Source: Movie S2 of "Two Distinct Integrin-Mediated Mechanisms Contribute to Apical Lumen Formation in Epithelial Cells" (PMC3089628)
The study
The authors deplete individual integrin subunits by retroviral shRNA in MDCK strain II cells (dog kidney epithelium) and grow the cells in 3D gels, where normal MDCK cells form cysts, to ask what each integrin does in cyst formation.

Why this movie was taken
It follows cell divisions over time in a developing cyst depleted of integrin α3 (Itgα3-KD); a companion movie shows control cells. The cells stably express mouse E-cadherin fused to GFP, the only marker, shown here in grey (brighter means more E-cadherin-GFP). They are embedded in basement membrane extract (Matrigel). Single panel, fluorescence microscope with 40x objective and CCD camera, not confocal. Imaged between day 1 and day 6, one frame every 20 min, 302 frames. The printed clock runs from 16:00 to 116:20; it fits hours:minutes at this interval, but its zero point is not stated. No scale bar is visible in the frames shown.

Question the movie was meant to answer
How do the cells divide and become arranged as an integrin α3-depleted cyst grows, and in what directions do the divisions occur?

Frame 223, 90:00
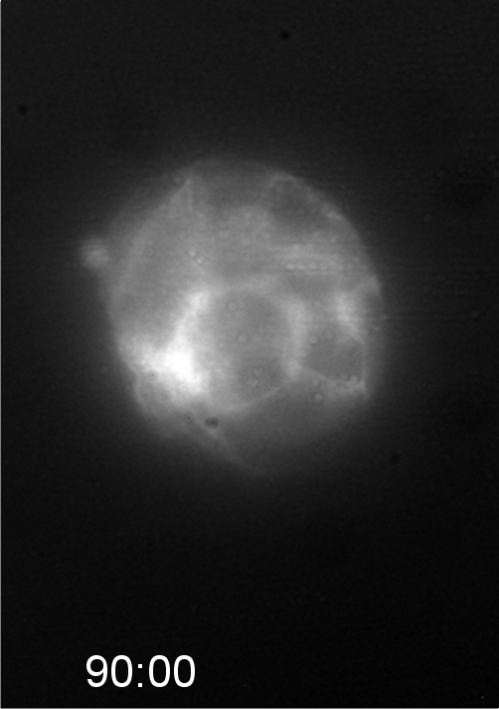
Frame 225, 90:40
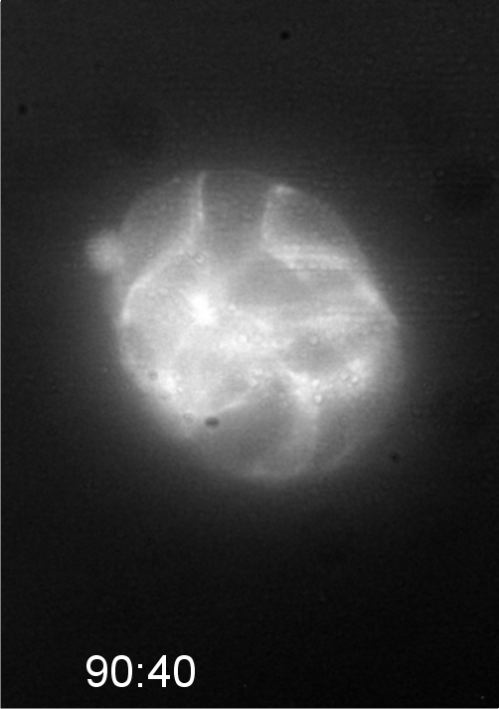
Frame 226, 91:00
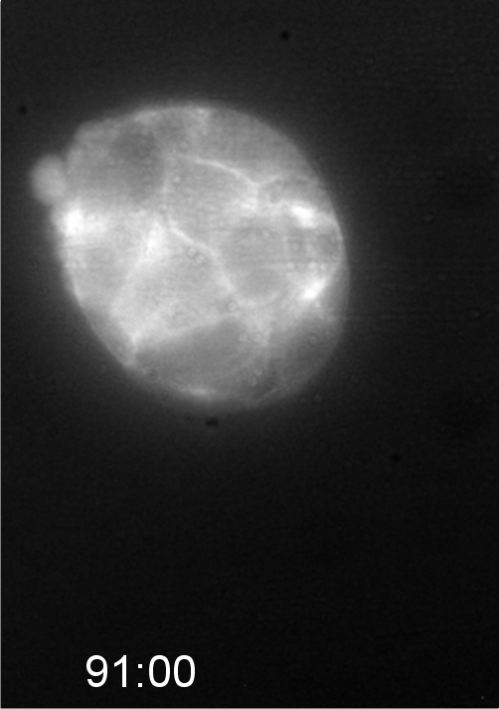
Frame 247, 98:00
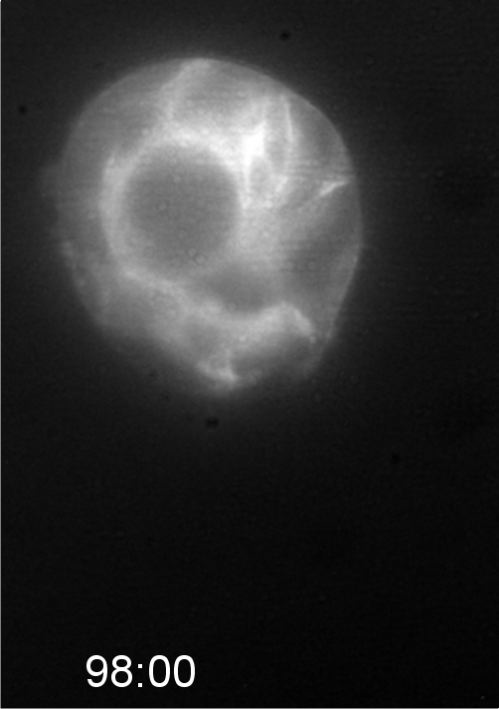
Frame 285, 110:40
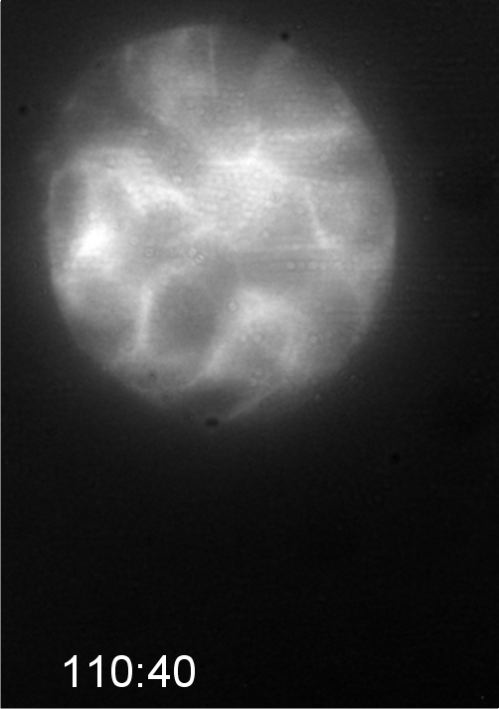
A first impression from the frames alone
A large round space opens within about an hour, briefly has contacts ending on its rim, then shrinks. Seen: nothing comparable at 96:40. A smooth circle about a third of the ball's width is present by 98:00. At 99:00 it has a thin, slightly polygonal E-cadherin rim, with several cell borders joining the rim from the left, top and right. By 100:40 it is smaller, and by 102:20 it is a reduced oval. The borders meeting the rim at 99:00 modify my earlier note that no contacts end on it: for a short time neighbours surround it somewhat as a wall surrounds a lumen. Inference: it could be an unstable, pressurised lumen that inflates and drains because its seal or polarity fails. It could also be a large vacuole, a cell engulfed by its neighbours, or a swollen rounded cell. Lasting over two hours makes ordinary mitotic rounding less likely. Repeated opening and collapse would mean that α3-depleted cells can start a cavity but cannot keep it.

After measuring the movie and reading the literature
Dark round 'cavity' may be a rounded cell
A large dark round space in one ball of integrin-α3-depleted kidney cells is real in the images, but it comes into view while the ball is rolling and ends with a bright border across it rather than by shrinking, so opening and collapse of a cavity is not shown and a large rounded cell is the somewhat better reading.

Normal MDCK balls hollow out around one cavity. The question was whether an α3-depleted ball briefly opens a cavity and loses it. The tests that would decide (nuclear marker, apical or fluid marker, z-stacks) cannot be run on this single-marker widefield movie, and the event occurs once in the only knockdown movie.

The object is real. For nine frames (98:00-100:40) there is a dark disc with an E-cadherin rim, about 35-45% of the ball's width, with neighbour borders meeting it.

Both halves of 'opens then shrinks' change on inspection. A dark bean-shaped area is present from 97:00, while the section is being replaced quickly: frame-to-frame correlation 0.42-0.57, then 0.65-0.87 once the disc is in view. Over an hour the knockdown section keeps 0.31, the control 0.58. So its arrival needs no inflation. Later the inner edge moves inward, from 138 to 108 px, but the outer rim stays at 138-146 px through frame 257. An internal bright band is absent in 9 of 9 frames before 255 and present in 5 of 5 after; by 258 two compartments lie there. The first reader's smaller oval is one of them.

Is it a cell or a cavity? The control's lumen is a broad dip without a rim; rounded control bodies have rims in 5 of 5 frames measured, and one matches the disc's dark interior. The authors mark such bodies as dividing cells in Figure S4. I infer a large rounded cell, about 55%, and a division at the end, about 35%.

Several results go against this. The band is no stronger than at random positions in the ball, so it is not proof of division. Three clear control bodies were fully round for one frame each, and only two were seen to divide, while this one lasted nine. It is larger than any other round body measured, and darker inside than the knockdown cell the authors mark and than four of five control bodies. It disappears when turnover is slow, which rolling explains poorly. A lumen, transient or passing through, keeps about 37%; fixed knockdown cysts do contain several.

What stands is narrow: opening and collapse of a cavity is not shown here. The paper does not discuss this event in the passages read. Mitotic rounding of MDCK cells among neighbours is known (PMC4696517). A weak lead remains: 3 of 3 knockdown round bodies were larger than 5 of 5 control ones at equal scale, hand-picked, one ball each, cause untested.

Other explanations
(a) A real small or transient lumen, about 25%. For: dark, lasts 9 frames, several neighbours meet its rim, inner edge moves inward, and fixed knockdown cysts in this gel have multiple lumens. Against: E-cadherin rim, not expected on an apical surface (established knowledge), though lateral contacts near a lumen edge could blur into one in widefield; outer rim does not contract before 258; a border then crosses it.
(b) A stable lumen or vacuole passing through the section, about 12%. For: fast turnover. Against: as for (a), and slow turnover at its end. This also removes the open-collapse claim.
(c) An engulfed, swollen or dying cell, about 6%. For: round, large, enclosed, long-lived. Against: no fragments or blebs seen.
(d) Splice, saturation or display artefact, under 2%. Frames are distinct and interior values are mid-range; tissue saturation was not measured separately.

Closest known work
Nearest opened paper: PMC4696517 (passages read): mitotic MDCK cells, with E-cadherin-GFP, round up against neighbours. Same: rounding within an epithelium. Differs: 2D layer, normal cells, no integrin depletion. If the object is a rounded cell, nothing is left as new except its size and duration, both single-object.
PMC12238380 (passages read): live MDCK cysts with E-cadherin and podocalyxin; lumens nucleate after division or contact, then fuse to one. Differs: lumens are identified by an apical marker; the passages I read do not report repeated opening and collapse in ordinary growth.
PMC3089628 (source; passages read, figures viewed): same movie, this event not mentioned.
PMC5058720 (search opening only, a check, not opened): integrin signalling controls cytokinetic abscission in fibroblasts; a lead for the size idea only.

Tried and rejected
Inner-edge tracing as proof of shrinkage: it moves from 138 to 108 px, but the outer fit stays near 142-146 px. Ellipse fits failed on several comparison cells and were replaced. Interior darkness as a lumen test: not decisive (local ratio 0.80-0.82 for the body, 0.86-0.94 for another dark cell of the ball, 0.89-0.90 for the control lumen). Band score as a division test: changes at the right time but random positions score as high. Optical flow of the rim: no consistent expansion or contraction, method unvalidated. Frames 293-294: a second round body followed by a bright line, suggestive only. Repeated open-collapse cycles: none established. A search for lumen oscillation in MDCK cysts returned no match.

